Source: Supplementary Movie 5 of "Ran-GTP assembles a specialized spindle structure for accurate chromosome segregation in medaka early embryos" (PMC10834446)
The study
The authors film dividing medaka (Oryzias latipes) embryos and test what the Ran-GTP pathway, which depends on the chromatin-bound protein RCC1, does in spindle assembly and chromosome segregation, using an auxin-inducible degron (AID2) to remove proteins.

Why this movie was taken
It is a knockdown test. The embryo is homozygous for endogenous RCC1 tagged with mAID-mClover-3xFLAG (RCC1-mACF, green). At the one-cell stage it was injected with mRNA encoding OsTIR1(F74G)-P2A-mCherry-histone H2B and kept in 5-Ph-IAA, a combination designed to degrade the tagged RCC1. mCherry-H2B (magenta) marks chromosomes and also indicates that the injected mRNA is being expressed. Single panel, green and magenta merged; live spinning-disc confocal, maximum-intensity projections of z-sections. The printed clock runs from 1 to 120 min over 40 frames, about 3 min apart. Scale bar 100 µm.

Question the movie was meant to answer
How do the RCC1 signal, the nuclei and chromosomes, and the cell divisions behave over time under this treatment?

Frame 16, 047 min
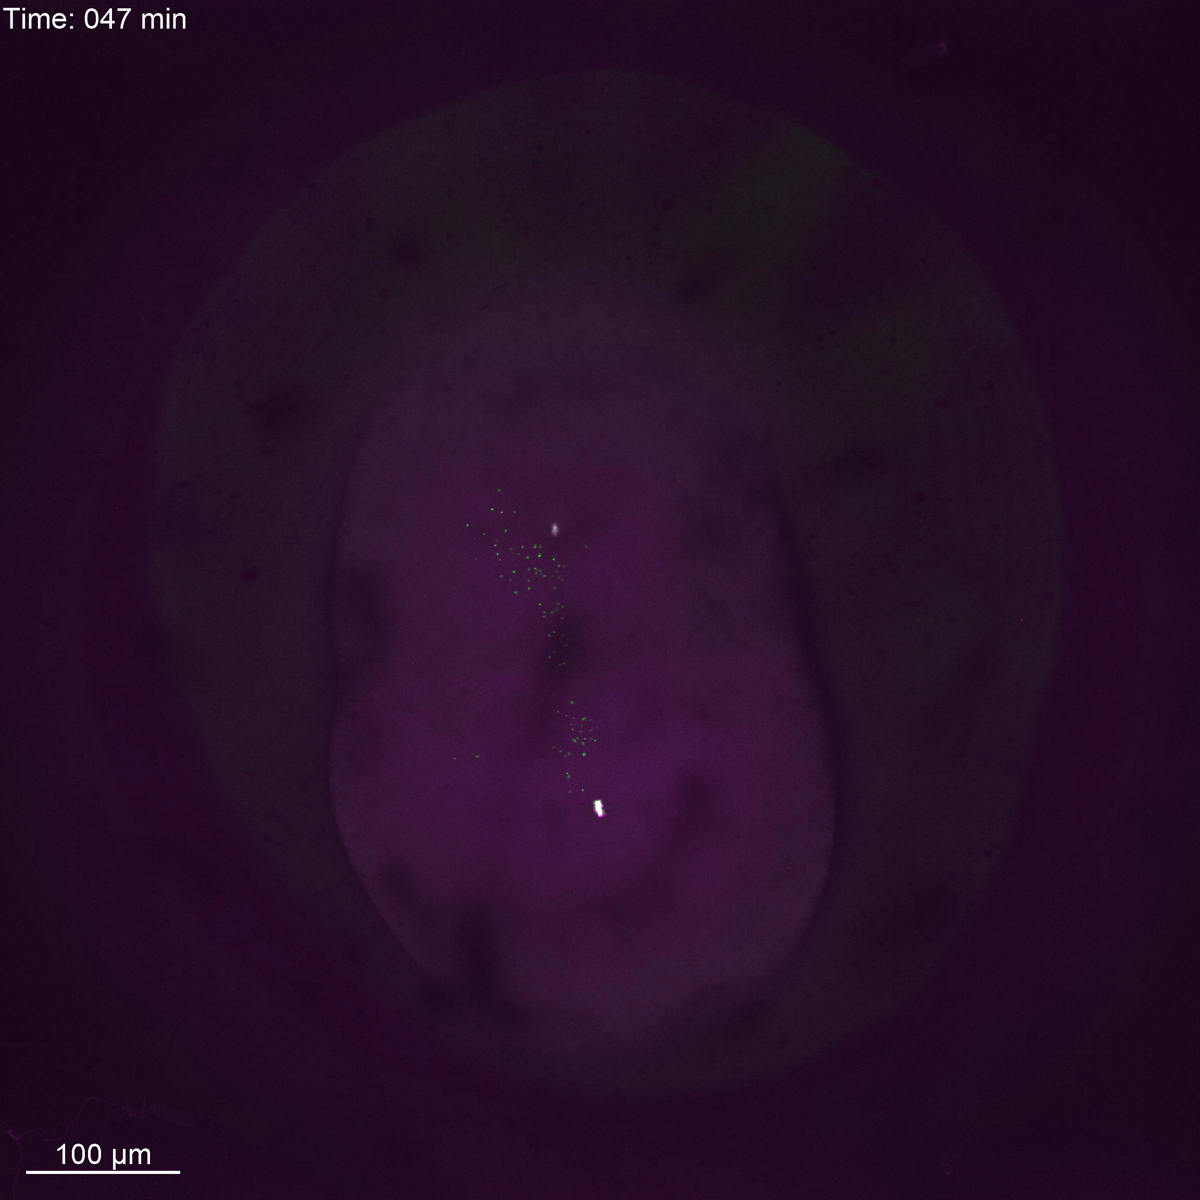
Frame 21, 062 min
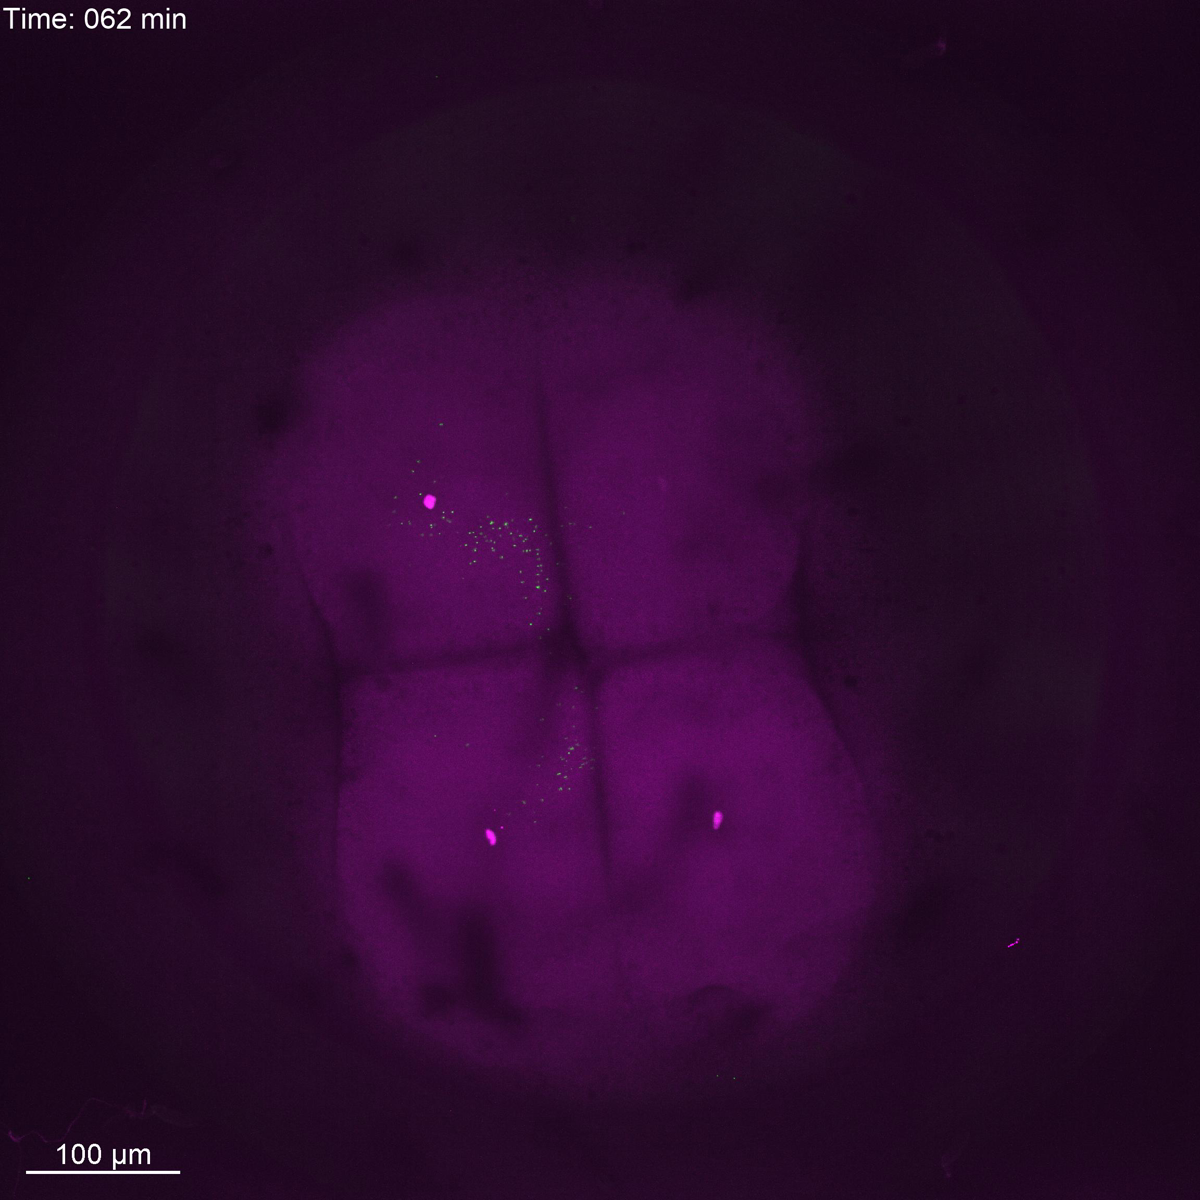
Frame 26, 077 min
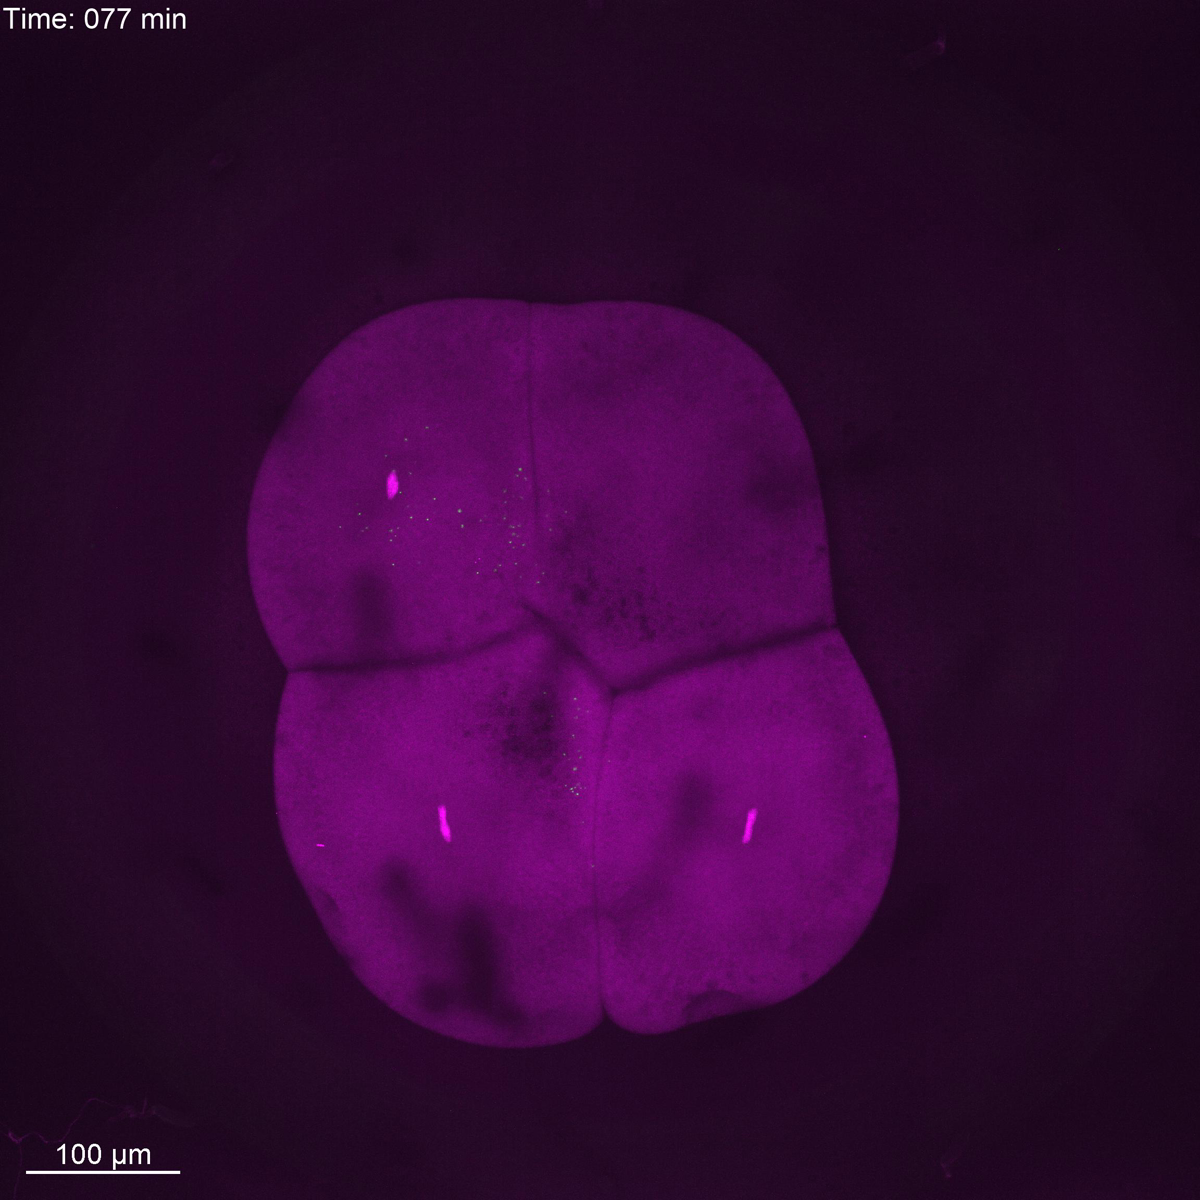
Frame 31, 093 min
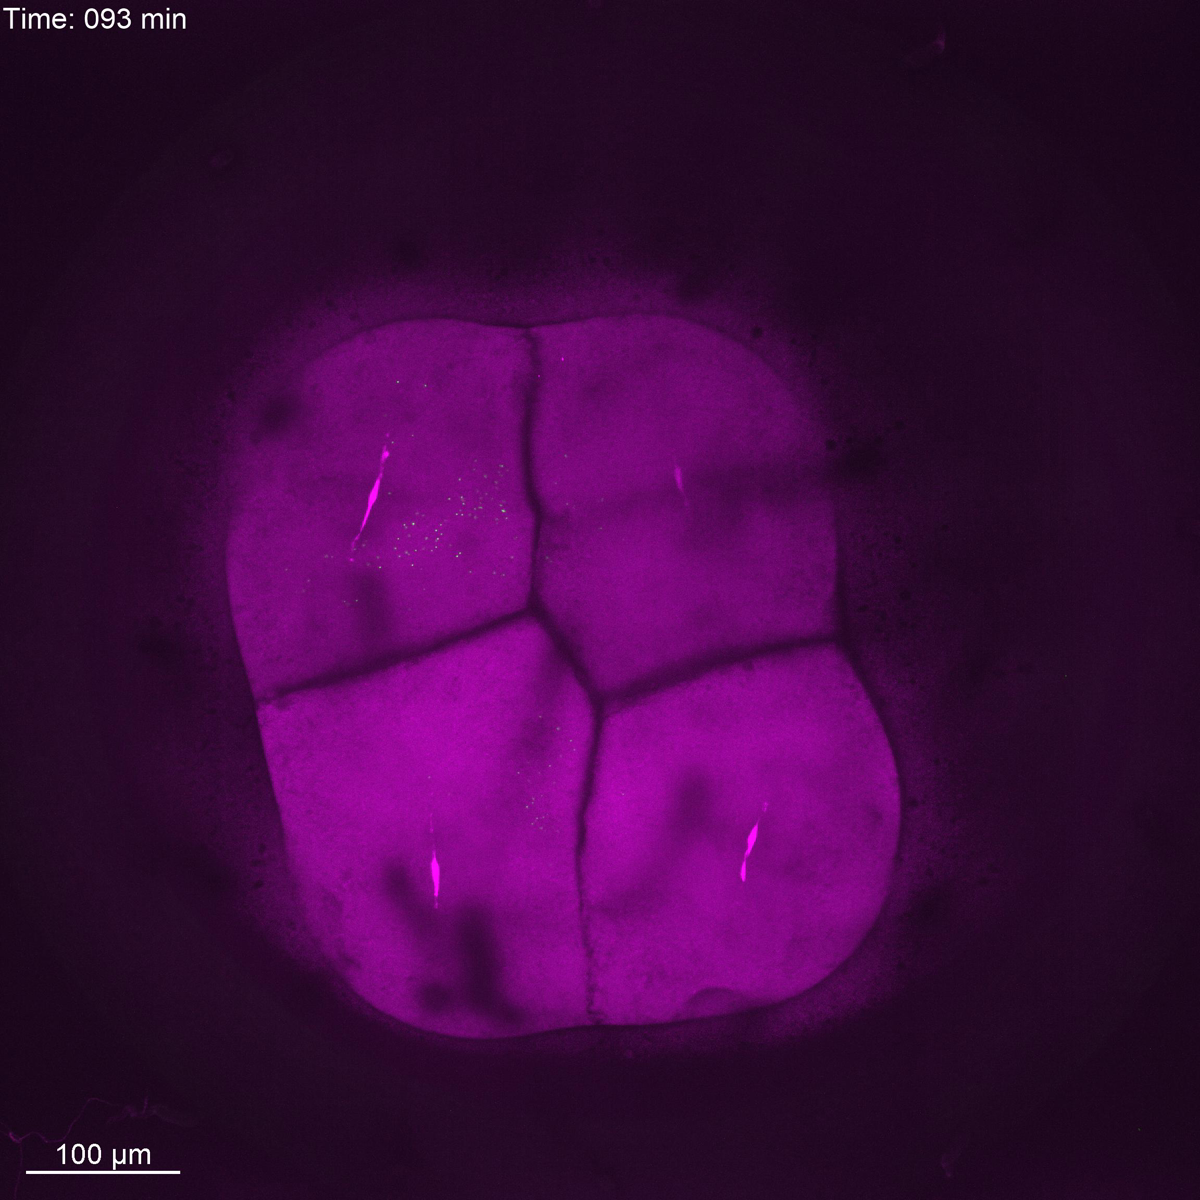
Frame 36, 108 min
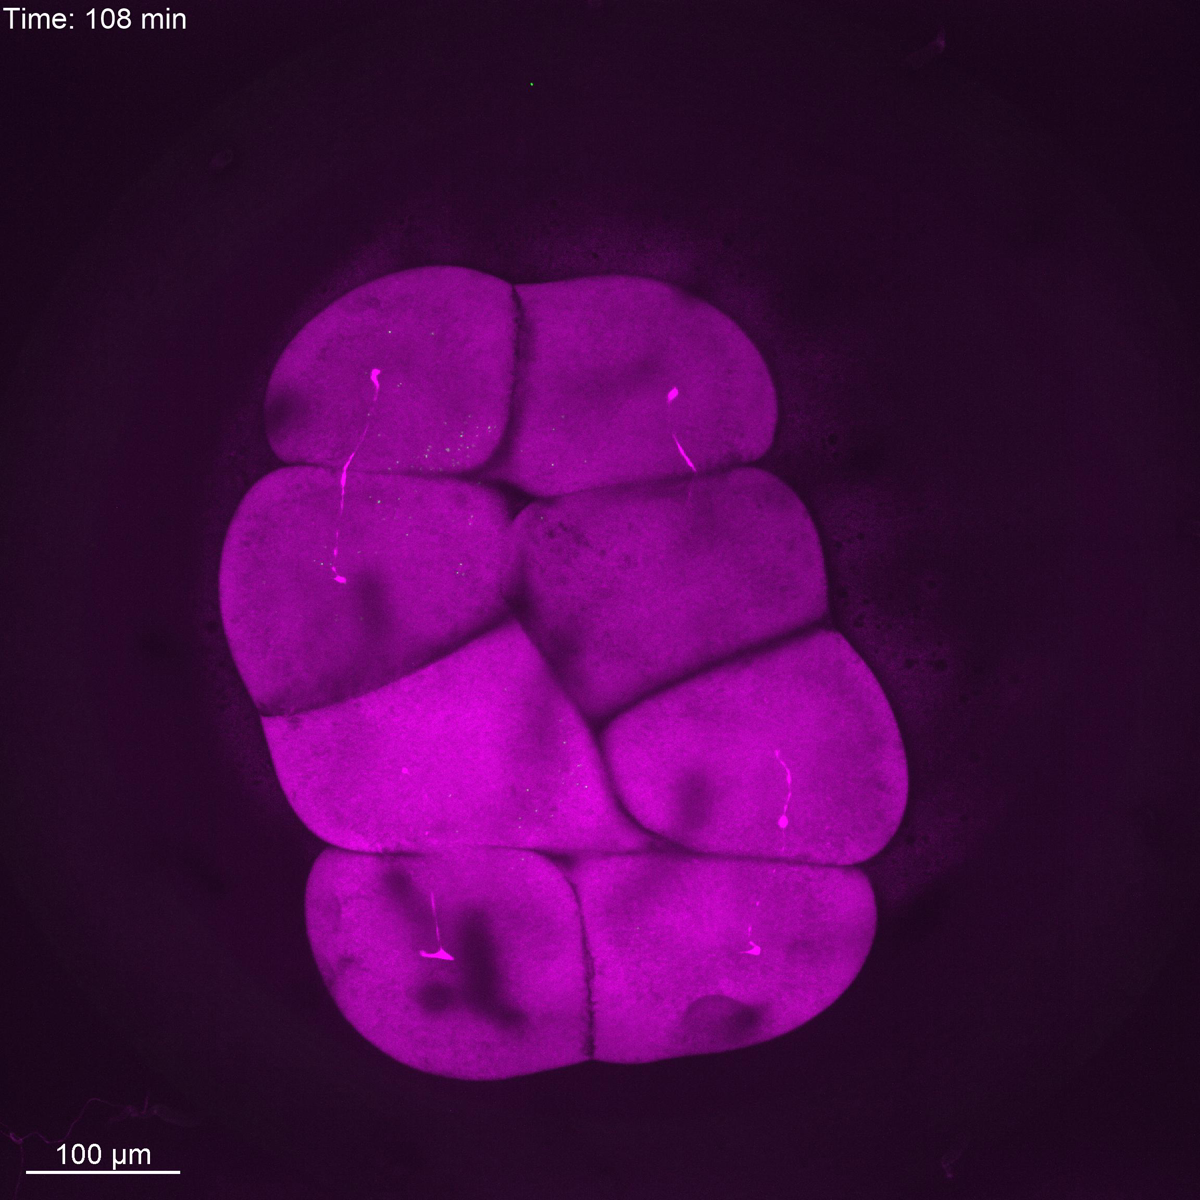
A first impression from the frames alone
RCC1-depleted chromatin is stretched before mitosis and shortens as mitosis begins. Frames: chromatin without detectable RCC1 lengthens to rods of about 24 µm along the coming division axis by 77 min, then shortens to 12 to 16 µm bodies at 83 to 87 min. Stretch followed by recoil suggests elastic chromatin under interphase load. Established: separating centrosomes are coupled to nuclei, and the notes say nuclei with functioning RCC1 also lengthen but stay wider. Inference: without import-driven growth or a complete envelope and lamina, the same centrosome forces may deform chromatin excessively. Depletion could thus damage chromosomes in interphase, before any spindle defect.

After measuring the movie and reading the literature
Thin nuclei without RCC1, not overstretched chromatin
In one medaka embryo losing the protein RCC1, two nuclei became long thin rods and shortened as division began; normal nuclei also lengthen and shorten, and the unusual thinness is already plotted by the authors.

Does RCC1 loss overstretch chromatin before mitosis? First, what cannot be answered: no lamina, import, dynein or DNA-damage measurement exists here, and only one depleted embryo was filmed.

The shape change is real in 2 of 4 blastomeres. The lower bodies grow from about 7-8 to 23.5 um by 77 min, about 5 um wide, then shorten to 9-14 um by 83-87 min. A third reaches only 15 um and barely shortens; the fourth is too dim. Faint RCC1 remains early in the window.

Stretch and recoil are not needed to explain it. In the control Movie 1, 11 of 11 measured nuclei lengthen and then compact at mitotic entry, reaching 18-24 um at the 4-cell stage and up to 30 um at the 8-cell stage, with centrosomes at both ends in the two shown enlarged. In this embryo one cycle earlier, 2 of 2 nuclei collapse the same way with the same marker. Four of four RanT27N 4-cell nuclei also lengthen and shorten. The shortening is best read as nuclear envelope breakdown and chromosome condensation (inference).

What is unusual is thinness: about 5 um against 10-13 um in the 4-cell control. Several numbers favour some extra deformation: the two rods have higher aspect ratios than any control nucleus measured, lengthen about 3-fold rather than 2-fold, exceed the 18.4 um reached by the earlier nucleus in the same embryo, and widen as they shorten. But their area nearly triples at constant width, which suggests growth along one axis rather than a fixed body drawn out.

The paper already reports this. Fig. 7i shows overlapping long axes and smaller short axes; Figs 7g and 8e and Supplementary Fig. 7 show the shapes. The supplement proposes that centrosome forces deform nuclei with a weak lamina, as speculation. At blastula stage the effect is absent (Fig. 9c). The nearest other paper opened, PMC9377710, shows lamin A making Xenopus-extract nuclei rounder, but with nuclear actin as the force.

That stretching harms chromosomes is not supported: the least stretched of three bodies also bridges, and the longest control nucleus divides into two masses. This is too few to exclude it. A possible slowing of compaction was tested and overlaps the control (2 of 2 rods take two frames, but so do 3 of 11 control nuclei).

Verdict: an ordinary nuclear cycle in abnormally narrow nuclei, already plotted and discussed in the source.

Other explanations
1. Excess centrosome-driven deformation of a weak nucleus (about 10% as the main cause of length; compatible with the best explanation). For: higher aspect ratio than control. Against: area triples at constant width (2 of 2 rods). Untested mechanically.
2. Elastic chromatin recoil as the reason for shortening (about 5%). For: 2 of 2 rods widen while shortening. Against: 11 of 11 control nuclei compact at the same stage, as do 2 of 2 earlier nuclei here.
3. Interphase stretch damages chromosomes (about 3%). No damage marker exists. For: thin nuclei and bridges co-occur; a direct chromosomal effect of RCC1 loss was raised by a reviewer and left untested. Against: the least stretched of 3 bodies (upper left) still gives a bridge, and the longest fixed-threshold fit at frame 32 (137 px, about 89 um; bridges fragment, so approximate); the 30.1 um control nucleus gives two separate masses at frame 45.
4. Imaging artefact (about 2%). Saturation and rising H2B bias width and area but cannot give a smooth 3-fold length change in two cells.

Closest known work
PMC10834446 (source, opened): same nuclei, same axes, same centrosome-force and weak-lamina idea. Left over: only the length time course.
PMC9377710 (opened): adding Lamin A makes Xenopus-extract nuclei rounder, and notes elongated nuclei after Lamin A knockdown in mouse cells. Same: weak lamina lets nuclei deform. Differs: the force studied is nuclear actin, not centrosomes; no RCC1 loss, no embryo.
PMC10260010 (not opened, search result only): Xenopus chromosome and nuclear size scaling.
PMC2850381 (not opened, search result only): BICD2/dynein at nuclear pores tethers centrosomes in mammalian cells.

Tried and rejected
Fixed-threshold segmentation also picked up cytoplasmic and membrane texture, so half-maximum fits were used. Upper-right body too dim. Integrated intensity unreliable. A fixed crop missed one Movie 4 nucleus, so nuclei were tracked; 2 of 4 Movie 4 4-cell nuclei reached only 14-15 um and shrank modestly. My first claim that controls lose most length in one frame was too strong and is withdrawn: 3 of 11 take two. In a check three Movie 1 rows were overwritten by repeated labels, so counts were taken from a check. RCC1-mCherry dims at breakdown in Movie 1 frame 32, so that length is approximate; frames 33-34 confirm compaction. Five searches found nothing closer than the source.

